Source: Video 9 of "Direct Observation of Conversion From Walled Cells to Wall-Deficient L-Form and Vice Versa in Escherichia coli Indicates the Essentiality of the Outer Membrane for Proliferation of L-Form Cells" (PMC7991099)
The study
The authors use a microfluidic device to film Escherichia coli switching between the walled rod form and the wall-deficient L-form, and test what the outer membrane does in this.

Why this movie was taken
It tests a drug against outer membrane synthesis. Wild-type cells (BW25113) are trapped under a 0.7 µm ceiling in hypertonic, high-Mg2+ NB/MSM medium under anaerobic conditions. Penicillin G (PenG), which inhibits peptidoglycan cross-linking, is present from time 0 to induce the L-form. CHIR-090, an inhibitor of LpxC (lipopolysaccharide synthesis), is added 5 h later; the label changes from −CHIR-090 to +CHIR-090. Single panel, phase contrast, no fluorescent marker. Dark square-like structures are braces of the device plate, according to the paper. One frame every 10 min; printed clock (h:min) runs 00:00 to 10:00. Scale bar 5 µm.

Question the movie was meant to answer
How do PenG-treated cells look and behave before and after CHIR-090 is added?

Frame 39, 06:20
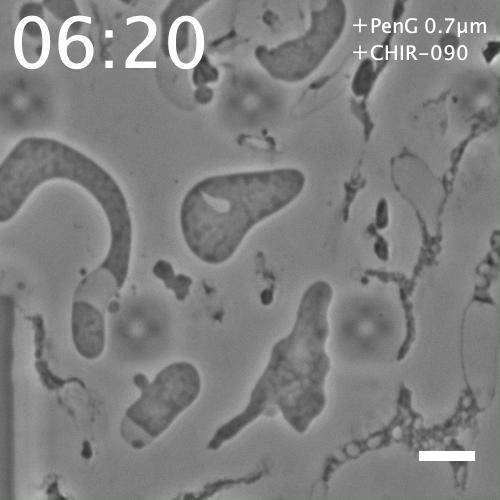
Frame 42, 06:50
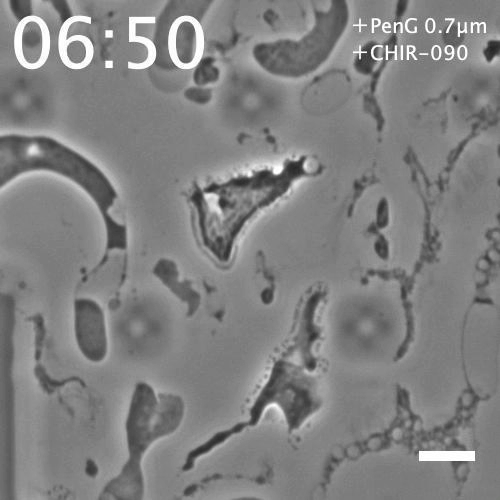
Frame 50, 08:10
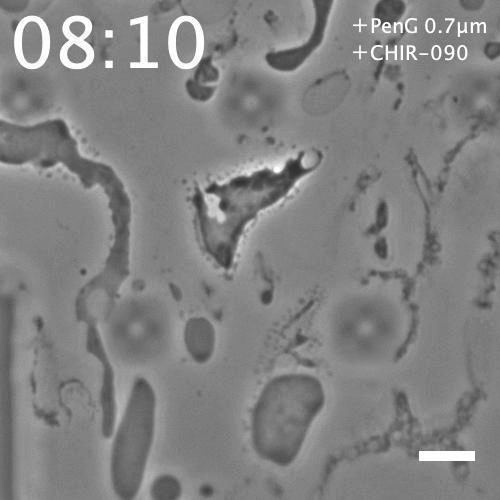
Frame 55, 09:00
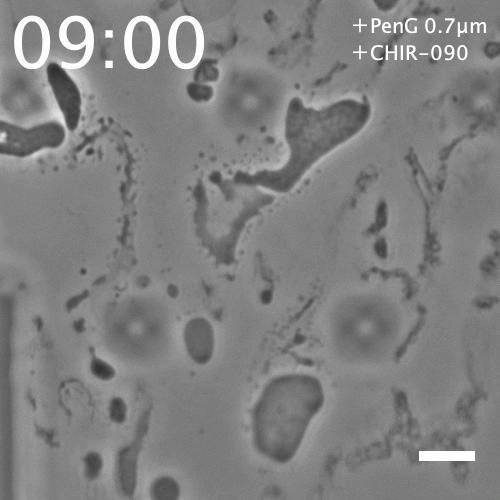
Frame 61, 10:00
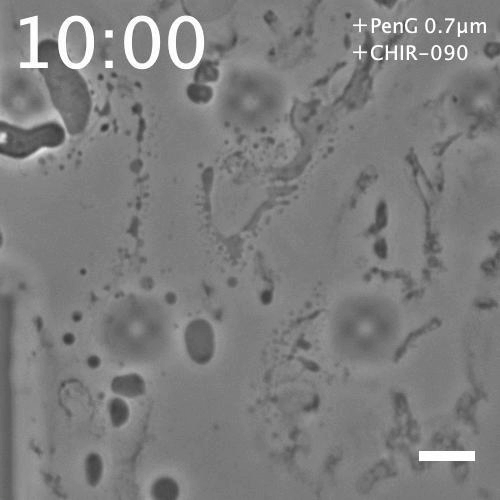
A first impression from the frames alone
A collapsed cell doubles its footprint within ten minutes, stays static for about two hours, then bursts abruptly. Seen: the cell is dark and angular by 06:30, re-expands between 07:10 and 07:20 into a broad body with coarse pale patches that even out, then barely changes in size until 09:20 and is a ragged remnant at 09:30. Inference: swelling this fast without later growth suggests water and solute re-entry after inner-membrane resealing, giving a body that is sealed but not growing. Osmotic swelling of a de-energised membrane is an alternative that would need no recovery of metabolism.

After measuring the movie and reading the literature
Some shrivelled wall-less bacteria re-inflate, then burst
In time-lapse films, five measured wall-less E. coli bodies that had shrivelled and darkened later swelled to 1.6-2 times that size and then broke up; three of the five held nearly the same size for about 30 to 120 minutes first.

No dye, fluorescence or quantitative phase exists here, so the cause cannot be tested; what follows is about shape.

Movie 9 was made to show that wall-less E. coli die when LPS synthesis is blocked. The flagged cell does not simply die. At 06:30 it contracts into a dark, angular mass and leaves its old outline as a row of beads (that these are outer membrane is inferred). Between 07:10 and 07:20 its main body expands from 20 to 36 µm², pales and becomes smooth and convex. The ratio is 1.78 to 2.05 over a fourfold range of thresholds, and braces and background do not change. It then slowly loses 11% of its peak area and breaks at 09:30. The observation is real, with small corrections: x1.8, and slow shrinkage rather than stasis.

It is not unique. Five measured bodies collapse, re-expand x1.6-2 and break up: this one, a body under penicillin alone and three in Movie 10. They were picked because they re-expanded, so they give no rate, and other collapsed cells never refill or disperse directly. Only three of the five hold a near-constant size; two swell until they break, as colloid-osmotic swelling predicts. Of five other movies opened, one repeats it. In Movie 7, cells collapsed under polymyxin B did not refill in the frames sampled. Because the penicillin-only body breaks up by 04:30, before CHIR-090 is added, CHIR-090 is not required.

In the focal body, area rises as darkness falls and their product changes by 3%, which argues for water entry rather than growth. Two measurements go against reading this as conserved mass: a halo-inclusive sum triples, and in Movie 10 the summed darkness drops 18-34%. Flattening of a thicker body is not excluded. 'Enclosed and not growing' fits all five; 'resealed' has no direct evidence, since a membrane that stayed intact or slowly admitted small solutes gives the same frames.

The paper says the outer membrane popped and cells lysed; Figure 5C at 07:30 prints a collapsed and a refilled cell without comment. The nearest opened result is the mlaA* death pathway: contraction with outer-membrane loss, then inner-membrane rupture. What is left as new is the re-expansion in between. I judge it a new case of a known kind. One-minute imaging with a permeability dye and cytoplasmic GFP would decide whether the barrier is lost and regained.

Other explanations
1. Colloid-osmotic swelling of a de-energised membrane permeable to small solutes but not protein, without recovery (about 45%; the leading mechanism inside the best reading). For: no growth; B and C swell steadily until they break; summed darkness slowly fades. Against: the focal body shrinks 11% before breaking.
2. Leak, then inner-membrane resealing (about 15%; inside the best reading). For: the focal body keeps its contents for 2 h. Against: no regrowth in any of the 5 bodies; no marker.
3. Height change: a thick contracted body flattening at constant volume (about 15%). For: the same reciprocal area and darkness, strong halo on collapsed bodies. Against: 0.7 µm nominal ceiling, unchanged brace contrast. Not excluded.
4. Field-wide osmolarity or flow change (about 5%). For: the focal and left cells both collapse at 06:30. Against: others collapse and refill at other times.
5. Growth (<3%). Against: speed, no gain in darkness.
6. Focus, drift, splice or cell replacement (<3%). Against: a check and the fixed bead row.
The rest (about 10%) is unassigned.

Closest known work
Nearest opened: PMC5874903 (passages read), which summarises earlier E. coli mlaA* work: outer-membrane lipid loss by vesiculation, cytoplasmic contraction, then inner-membrane rupture and death. Same: contraction with outer-membrane loss, then rupture. Differs: walled cells, excess LPS; no re-expansion in the passages read.
PMC11612287 (passages read): complement damages the outer membrane; inner-membrane permeation follows tens of minutes later after 5-10% swelling. Same: delay. Differs: walled cells, no prior collapse.
PMC8853513 (opened, limited passages): divalent cations prevent beta-lactam spheroplast lysis; no collapse-refill seen in them.
PMC7991099 (source, passages read): same cells.
Abstracts only: PMC8372035 (single-cell beta-lactam lysis), PMC9239154 (outer membrane and carbapenem tolerance), PMC7264237 and PMC7582836 (protoplast and spheroplast enlargement).
What is left as new: re-expansion of a collapsed wall-less body before rupture, in 5 bodies, with a hold in 3. Eight searches found no such sequence; coverage is limited to open papers' titles and abstracts.

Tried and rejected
Dry mass from darkness: rejected, because the halo-inclusive sum is not conserved and the mask sum falls 18-34% in Movie 10 cells. CHIR-090 as a requirement: rejected, because a PenG-only body does the same earlier. A hold as a general feature: narrowed to 3 of 5, because B and C swell until they break. Left-lobe and small-round-body segmentations caught small wrong objects and were discarded, so there is no measured non-collapsing control body. Movie 7 pre-drug dark cell: its area jump at 05:00 is a merge with a neighbour, not counted. Main-movie dark oval: loses darkness (70 to 41) at 05:00 with no area change, not counted as refilling.

